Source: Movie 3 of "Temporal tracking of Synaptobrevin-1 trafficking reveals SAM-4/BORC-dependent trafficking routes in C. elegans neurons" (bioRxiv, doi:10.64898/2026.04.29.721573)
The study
The authors follow newly released synaptobrevin-1 (SNB-1), a synaptic vesicle membrane protein, in touch receptor neurons of living worms. They use the RUSH system: SNB-1 carrying a streptavidin-binding peptide and eGFP is held in the endoplasmic reticulum (ER) by a streptavidin-KDEL hook, and feeding the worms biotin releases it. They ask which compartments it then passes through, and when.

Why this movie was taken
It is one of the wild-type time points for the cell body. It shows the cell body of a PLM neuron in an anaesthetised fourth-stage (L4) larva, 20 min after biotin feeding. Green is SNB-1::SBP::eGFP; magenta is CTNS-1::mCherry, a lysosomal membrane protein (cystinosin). Single merged panel, spinning-disk microscope, the two colours imaged one after the other at 3.2 frames per second (about 0.3 s per frame), played at 10 frames per second; 98 frames. Scale bar 5 µm. No clock is printed.

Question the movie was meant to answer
At this time after release, are there moving SNB-1 compartments in the cell body, and what is their relation to the compartments carrying CTNS-1?

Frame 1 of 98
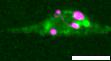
The PLM touch receptor neuron makes SNB-1, a vesicle SNARE needed for transmitter release, in its cell body and must export it to distant synapses. SNB-1 normally enters the ER membrane, passes through the Golgi and leaves in carriers that motors move along microtubules. Here the streptavidin-KDEL hook held SNB-1 in the ER until biotin released it 20 min ago, so a roughly synchronous cohort can be followed. CTNS-1 marks lysosomal membranes, and the test is whether moving SNB-1 carriers also carry it or stay separate.

At this moment the cohort appears to be in transit. SNB-1 still fills the spindle-shaped soma and the bases of its processes with a diffuse, uneven signal, probably ER, but is concentrated in a bright body wedged beside two large lysosomes and in a weaker patch at the opposite end of the soma. These are plausibly Golgi: no Golgi marker is present here, but in another PLM neuron of this study, 10 min after release, Golgi mannosidase II overlaps bright SNB-1 at both ends of the soma. CTNS-1 sits in four prominent compartments, about 0.6 to 1.5 µm across, whose pale areas hint at some SNB-1, or at blur from the neighbouring bright body. A faint, thin CTNS-1 tubule about 2 µm long runs from the oval lysosome toward a smaller one, suggesting that lysosomal membrane is being drawn out. One frame cannot show movement.

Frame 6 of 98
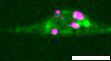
A CTNS-1 tubule joins the lysosomes but is only partly visible at most moments. It can be followed along nearly its whole length for most of the first second or so, from the oval lysosome to the structures beside the small one, then its middle dims until only a stub on the oval lysosome and a compact spot near the small one remain. The tubule stays on one line while it flickers, so it probably sways through the focal plane or is too thin to be seen constantly; retraction or fission is possible but not needed.

The round lysosome at the opposite end crept about 0.15 µm toward the soma's middle while the two largest lysosomes stayed put, so this is organelle movement, perhaps slow motor pulling or jostling, rather than worm drift.

The bright SNB-1 body is immobile, as expected of a Golgi-like station. In one process an SNB-1 spot holds its place for about 0.6 to 0.9 s, then signal appears roughly 0.7 µm farther out in the last frame. It could be an outbound carrier, but one step so close to the background flicker cannot show it.

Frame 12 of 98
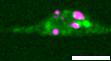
The lysosomal link persists: over these 1.9 s the faint, curved CTNS-1 thread again spans the gap between the oval lysosome and the small spot, clearest about 1 to 1.6 s in, before its middle fades once more. Its return along the same line favours a thin tubule that stays attached and sways through the focal plane, though breaking and regrowing is not excluded. In other cells such tubules are held under tension by motors on microtubules, which may apply here; in worm touch neurons, membrane tubules drawn from autolysosomes serve to reform lysosomes (PMC10002637). No SNB-1 can be seen running along it.

The round lysosome crept another 0.1 µm or so toward the soma's middle while the oval one stayed put, so its slow movement is sustained.

The bright SNB-1 bodies remain in place, with no carrier clearly budding from them. The SNB-1 spot in the process is still near its first position for about the first second, and others brighten and fade without a traceable path, so the outbound carrier I suggested remains unconfirmed.

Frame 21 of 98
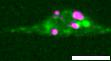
The small compartments among the lysosomes are now the most informative. A thin, curved structure just below the small lysosome persists through these roughly 2.8 s, looks like a pale mixture of CTNS-1 and SNB-1, and is drawn out to about 0.8 µm by the end. The faint central spot is similarly pale at times. Both clearly hold CTNS-1, but SNB-1 at the central spot is hardly brighter than in the surrounding, probably ER, membrane, and the curved structure lies at the edge of a brighter SNB-1 region. A small CTNS-1 compartment embedded in SNB-1-filled ER would look the same at this colour resolution, so shared membranes are possible but not shown.

The oval lysosome keeps its stub, and the thread to the central spot is mostly too faint to follow in single frames, though faint signal recurs along its route.

The round lysosome's creep was not sustained: it paused, then over the last 1.2 s slid back about 0.15 µm relative to its neighbours. That fits back-and-forth jostling, a tether, or opposing motors.

The bright SNB-1 body stays put. Discrete SNB-1 spots without visible CTNS-1 stand out in both processes at the end, probably carriers, but their direction is untraceable.

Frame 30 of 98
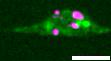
The round lysosome is now clearly shuttling. It continues the outward step seen at the end of the last interval, moving about 0.15 µm away from the soma's middle over the first 1.2 s. It then reverses and travels about 0.3 µm inward, fastest just after the turn at roughly 0.25 µm/s. The oval and largest lysosomes hardly move, so a twitch or refocusing is now unlikely. Opposing microtubule motors, or a springy tether, could produce such reversals, though neither is visible here.

The thin structure under the small lysosome and the central spot both persist in place with mixed CTNS-1 and SNB-1 signal. Their persistence makes chance flicker less likely, but does not rule out overlap with diffuse SNB-1. The oval lysosome keeps its short stub, with no thread to the small one.

The SNB-1-rich bodies stay put and release no resolvable carrier. The spots in the processes have faded into diffuse signal without a followable path, which weakens my reading of them as carriers.

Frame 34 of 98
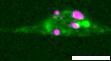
The round lysosome continues its inward run for about 0.13 µm, most of it in the first 0.6 s at roughly 0.2 µm/s, then pauses. The largest and small lysosomes stay put, so this is again local movement, consistent with a motor-driven run ending in a stall, or with a tether reaching its limit.

The oval lysosome may shift slightly toward the bright, stationary SNB-1 body, and their overlapping edge becomes more mixed. This suggests close apposition, perhaps contact, but blur prevents any claim that SNB-1 is transferred.

The thin structure under the small lysosome and the central spot keep their mixed SNB-1 and CTNS-1 signal. They seem joined in an arch for a single frame, too brief to call fusion.

In the process beside the bright SNB-1 body, an SNB-1 spot stays nearly stationary for about 0.3 to 0.6 s, then dims. It may be a paused carrier leaving focus, but it shows no directed transport.

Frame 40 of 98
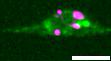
The lysosomal link is visible again in this interval as a bent CTNS-1 thread running from beside the small lysosome, through the position of the central spot, toward the lengthened stub on the oval lysosome. It is most complete about 0.6 to 0.9 s before the end; in the last frame its upper segment and the long stub stand out with a gap between them. This supports a lasting tubule that is only partly visible at most moments, and suggests that the "central spot" is a segment of it rather than a separate compartment. Two tubules meeting end to end could look the same.

In the last 0.3 s the small lysosome jumps about 0.3 µm toward the soma's middle, roughly 0.9 µm/s, while the largest and round lysosomes barely move. A step this abrupt and local suggests a motor or released tension rather than drift or refocusing. The mixed structure below it shifts with it, hinting at attachment, but the central spot does not.

The round lysosome creeps only about 0.07 µm inward. The bright SNB-1 body is fixed and releases no traceable carrier.

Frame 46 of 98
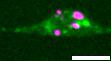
The CTNS-1 tubule remains between the oval and small lysosomes, but it is visible piecemeal. Its bent path can be followed in part over most of these 1.9 s, with the upper segment near the small lysosome and the stub on the oval one reappearing along the same line. By the end the upper segment remains, while the stub has shortened or left focus. Recurrence along one route favours a lasting, flexible tubule over repeated growth, though no frame here proves continuity.

The small lysosome drifts back only about 0.1 µm and dims, perhaps moving slightly out of focus, so the inward pull was not sustained. The structure beneath it keeps its mixed SNB-1 and CTNS-1 signal. The round lysosome is still paused.

A small SNB-1 patch without visible CTNS-1, between the round and oval lysosomes, changes shape but stays in place, so it is not a travelling carrier. In the process beyond the weaker SNB-1 patch, one SNB-1 spot near the imaged end stays within about 0.3 µm for over a second, probably a stationary vesicle cluster or paused carrier. The bright SNB-1 body again releases no resolvable carrier.

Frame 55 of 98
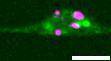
The small lysosome is now moving back toward the cell edge. It holds still for about the first 1.5 s, then slides roughly 0.15 to 0.2 µm away from the soma's middle, at about 0.1 µm/s, while the largest and round lysosomes stay nearly fixed. It has thus undone most of its earlier inward shift, which fits a loosely tethered organelle or weak, opposing motor pulls rather than directed transport.

The CTNS-1 segment beside it fades about 2 s in, then reappears in the same place and does not follow the lysosome. That weakens the idea that a taut tubule pulls on it; a slack connection or a separate compartment fits better. The oval lysosome again tapers into a stub pointing along the old route, but no continuous thread is visible.

The flat structure under the small lysosome keeps its mixed SNB-1 and CTNS-1 signal. The bright SNB-1 body remains fixed. In the process opposite it, the SNB-1 spot near the imaged end dims and returns without moving on, so it is a stationary compartment, while the rest of the SNB-1 there blurs into a continuous line with no traceable carrier.

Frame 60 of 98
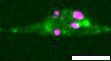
The round lysosome is on the move again. After its long pause it stays put for about the first 0.6 s, then slips roughly 0.1 to 0.15 µm away from the soma's middle, at about 0.15 µm/s. The largest and oval lysosomes barely shift, so this is another local reversal, consistent with opposing motors or a loose tether.

In the process beyond the weaker SNB-1 patch, an SNB-1 spot emerges from the diffuse line and stays nearly in place for about 0.9 s, brightening as it does. This is the clearest discrete SNB-1 compartment there so far, probably a paused carrier or a small accumulation. Its final pale edge could reflect some CTNS-1, but is too faint to show that both proteins share a membrane.

The structure beneath the small lysosome tilts slightly yet stays beside it, with mixed signal. The segment of the possible tubule also persists, without a continuous link to the oval lysosome. The bright SNB-1 body flickers in outline but releases no traceable carrier.

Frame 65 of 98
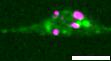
A membrane carrier containing SNB-1 is now travelling outward along the process beyond the weaker SNB-1 patch, the first in this movie that can be followed from frame to frame. The spot that had paused there stretches and starts to move within about 0.3 s, makes its largest step over the next 0.3 s, then advances steadily at about 0.8 µm/s, covering roughly 1.4 µm away from the soma. This speed and one-way course suit kinesin transport on microtubules, probably by UNC-104/KIF1A, which carries synaptic vesicle precursors in worms. So the spot was a paused carrier rather than a static accumulation.

The carrier looks pale, but this is no evidence for CTNS-1: particles in a recording of SNB-1 alone look about as pale, because colour is recorded more coarsely than brightness. Whether it holds CTNS-1 stays open. In earlier work on PLM, most vesicle-protein carriers in the process lack CTNS-1, and the minority that carry it move mainly back toward the soma (PMC11081264), so an outbound carrier without it is the likelier reading.

The round lysosome creeps another 0.13 µm or so outward, mostly in the last 0.6 s. The bright SNB-1 body shows two clearer lobes but stays in place, so the carrier's origin remains unseen.

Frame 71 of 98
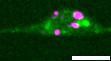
The round lysosome makes its fastest move so far. It finishes its outward creep over the first 0.9 s, adding roughly 0.1 µm, pauses, then reverses and travels about 0.3 µm toward the soma's middle. About 0.2 µm of that comes within one frame, near 0.6 µm/s, while the small lysosome stays put and the other two barely shift. This abrupt run is in the range of motor transport in other cells, so a motor taking over is likely, although recoil of a stretched tether could look similar. The lysosome turns paler around the pause and recovers on moving inward, which suggests transient overlap with the neighbouring SNB-1 patch rather than lasting SNB-1 uptake.

The outbound carrier is lost near the imaged end of the process, probably having left the field. Later SNB-1 spots there show no followable run.

The structure under the small lysosome and the possible tubule segment persist with mixed signal, still without a continuous link to the oval lysosome's stub. The bright SNB-1 body releases no traceable carrier.

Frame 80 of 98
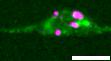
A second SNB-1 carrier probably moves outward along the process beyond the weaker SNB-1 patch. A spot about 0.6 s into the interval advances roughly 1 µm away from the soma within the next 0.6 s, near 1.7 µm/s, then holds still for about 0.9 s at almost the same place where the first carrier paused, and in the last 0.3 s steps about 0.3 µm farther out. Run, stop and restart on one line fit kinesin transport interrupted by a stall, perhaps at a local obstacle or vesicle cluster, though neighbouring spots make this path less certain than the first. Its pale look does not show CTNS-1.

The round lysosome keeps moving toward the soma's middle, but its fast run has become a slow creep of about 0.1 µm over these 2.8 s. The small lysosome stays put, and the largest and oval ones shift only about 0.05 µm the opposite way, so this is still local movement. A motor working against a load or tether would explain it, though passive settling after the earlier jump would too.

The central spot and the structure under the small lysosome persist with a varying balance of CTNS-1 and SNB-1, which has swung both ways before and probably reflects focus and overlap rather than steady loading with SNB-1. No continuous thread reaches the oval lysosome's stub. The bright SNB-1 body stays fixed, with no traceable budding.

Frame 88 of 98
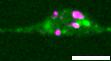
The second SNB-1 carrier probably completes its outward run. After its pause in the process beyond the weaker SNB-1 patch it advances in nearly every frame over the first 1.2 s, about 1.4 µm away from the soma at roughly 1.1 µm/s, dimming once on the way, and reaches the end of the imaged process. This again suits kinesin transport of a vesicle precursor, though nearby spots leave some doubt that it is one object. Other SNB-1 spots in both processes give no followable run.

The oval lysosome extends its membrane tubule again. Its stub, about 0.5 µm long at the start, shortens and lengthens over the first 1.6 s, then reaches roughly 1 µm in the last 0.9 s as a tapering CTNS-1 strand. Just before the end, a faint trace bends from it toward the central spot along the old route, but a gap remains. This again favours a lasting, flexible tubule that is only partly in focus, though regrowth from the stub could look alike.

The lysosome's body ends about 0.1 µm closer to the bright SNB-1 body and becomes paler. Tension along the tubule would not pull it that way, so jostling is likelier, and the paleness probably reflects overlap rather than SNB-1 uptake.

The round lysosome has now stopped. The SNB-1 patch beside it brightens late without travelling, and the bright SNB-1 body releases nothing traceable.

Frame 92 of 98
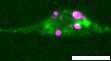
The oval lysosome is moving away from its own tubule. For about the first 0.6 s the CTNS-1 strand is long and can be followed faintly along most or all of the old route to the central spot. Over these 1.2 s the lysosome drifts about 0.1 µm and then moves roughly 0.15 µm in the last 0.3 s, away from the soma's middle, while the round and small lysosomes stay put. The strand is then no longer seen: a pale, blurred CTNS-1 patch is left just behind the lysosome. The neck may have stretched thin or pinched off, but one frame, with the tubule often out of focus, cannot show fission.

At the same last step the largest lysosome's body holds still, but its end draws into a narrow CTNS-1 tail along the bright SNB-1 body. The outer lobe of that body seems to shift by about 0.1 µm while its inner lobe does not, and the tail now overlaps the outer lobe, so this is more likely overlap than real movement. Tail and lysosome changing in one step could mean that something pulled on both, but nothing here shows what.

No SNB-1 carrier can be followed in either process.

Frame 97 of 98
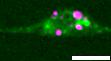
The largest lysosome's tail is narrowing into a bead. The CTNS-1 tail stays joined to the lysosome for about the first 1.2 s while its tip swells beside the bright SNB-1 body; in the last 0.3 s the neck thins clearly and the lysosome's body has rounded up. CTNS-1 signal in the neck never falls to background, so this may be a tubule on its way to fission, membrane flowing into a bead, or a thin neck slipping out of focus. In worm touch neurons, dynamin is needed to sever such lysosomal tubules (PMC10002637), but no cutting is seen here. The bead's paleness could be true mixing with SNB-1 or overlap.

The oval lysosome continues away from the soma's middle by about 0.25 µm, most of it in the first 0.9 s and a further step at the end. The pale patch on its old tubule route hardly follows, so their gap widens. This strengthens the case for detachment, although a fine connecting thread could remain unseen.

The bright SNB-1 body stays wedged between these lysosomes and buds nothing traceable. SNB-1 spots in the processes show no followable run in this interval.

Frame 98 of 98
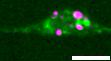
The neuron changes little in this last 0.3 s. The oval lysosome slips up to about 0.1 µm farther away from the soma's middle, but the other lysosomes shift slightly the same way, so part of this may be whole-cell drift. The pale patch on its old tubule route again fails to follow, which fits detachment without proving it. The bead beside the bright SNB-1 body still lies next to the largest lysosome with the same thin, CTNS-1-containing waist between them, so pinching-off remains unproven.

Across the movie, 20 min after release, much SNB-1 is still in diffuse, probably ER membrane and in stationary, plausibly Golgi bodies. Two outbound SNB-1 carriers ran along one process, the first clear and the second probable, with no firm sign of CTNS-1 in either. Small, persistent CTNS-1 structures overlap SNB-1 in the soma, but whether one membrane holds both proteins is unresolved. The large lysosomes remain dominated by CTNS-1; transfer of SNB-1 into them was not seen.

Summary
The PLM neuron makes SNB-1 in its soma and exports it toward synapses. Biotin released an ER-held cohort 20 min before this roughly 30 s recording. SNB-1 remained partly diffuse, probably in ER, and concentrated in bright, stationary bodies that are plausibly Golgi. None visibly budded a carrier. In one process, an SNB-1 spot paused at about 18 s, then ran outward at about 0.8 µm/s to the end of the imaged process by about 21 s. A second, probable carrier on the same line ran outward from about 23 s, paused for about 0.9 s at nearly the same place, then ran on at about 1.1 µm/s until about 26 s. Both fit kinesin transport. Other SNB-1 spots stayed in place.

The CTNS-1 lysosomes were more dynamic. The round one alternated inward runs, pauses and reversals, ending about 0.7 µm nearer the soma's middle; its fastest step (0.6 µm/s) came at about 21.5 s. The small one jumped about 0.3 µm inward at 12 s and then slid back. A CTNS-1 tubule lay along one route between the oval and small lysosomes and came in and out of view. After 27 s the oval lysosome moved about 0.5 µm away from it, leaving a pale patch behind, while the largest lysosome drew out a tail that narrowed into a bead.

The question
Partly. Moving SNB-1 compartments were seen, one clearly (frames 60 to 67) and one probably (frames 74 to 84), but both in the process rather than inside the soma. Neither shows CTNS-1 reliably: their pale look is shared by particles in a recording of SNB-1 alone. Within the soma, small structures beside the small lysosome carry CTNS-1 and look mixed with SNB-1 (frames 21, 30, 55, 80 and 98), and shift only locally. SNB-1 there is little brighter than in the surrounding ER, so overlap explains much of this and shared membranes are not shown. The large lysosomes stay CTNS-1-dominated, and the brightest SNB-1 bodies lie beside them without clear CTNS-1. I saw no transfer between them. In earlier work on PLM, a minority of vesicle-protein carriers hold lysosomal proteins and move mainly back toward the soma (PMC11081264); one cell and 30 s cannot test how often that happens here.

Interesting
1. Lysosomes extend CTNS-1 tubules and may shed them (frames 1, 10, 38, 86 to 98). This could reform lysosomes, as dynamin-dependent tubules do in worm touch neurons (PMC10002637), or make mixed carriers. Tubules are fairly certain, fission is not. Fast volumetric imaging with simultaneous detection, and photoactivating CTNS-1 in one lysosome, would test continuity; kinesin-1 or dynamin perturbation would test mechanism.

2. The round lysosome reverses repeatedly while its neighbours stay nearly still (frames 17 to 34 and 57 to 71). Local movement is fairly certain, but opposing motors versus an elastic tether is unresolved. Tracking it in dynein, UNC-116/kinesin-1 and ARL-8 mutants, or after microtubule depolymerisation, would distinguish them.

3. Both outbound SNB-1 carriers paused for about a second at nearly the same place in the process (frames 57 to 60 and 76 to 79). A vesicle cluster, microtubule end or actin patch there might stall motors; with two carriers, one only probable, it could be coincidence. Kymographs from many PLM neurons with microtubule-end and actin markers, and sam-4 or unc-104 mutants, would test it.

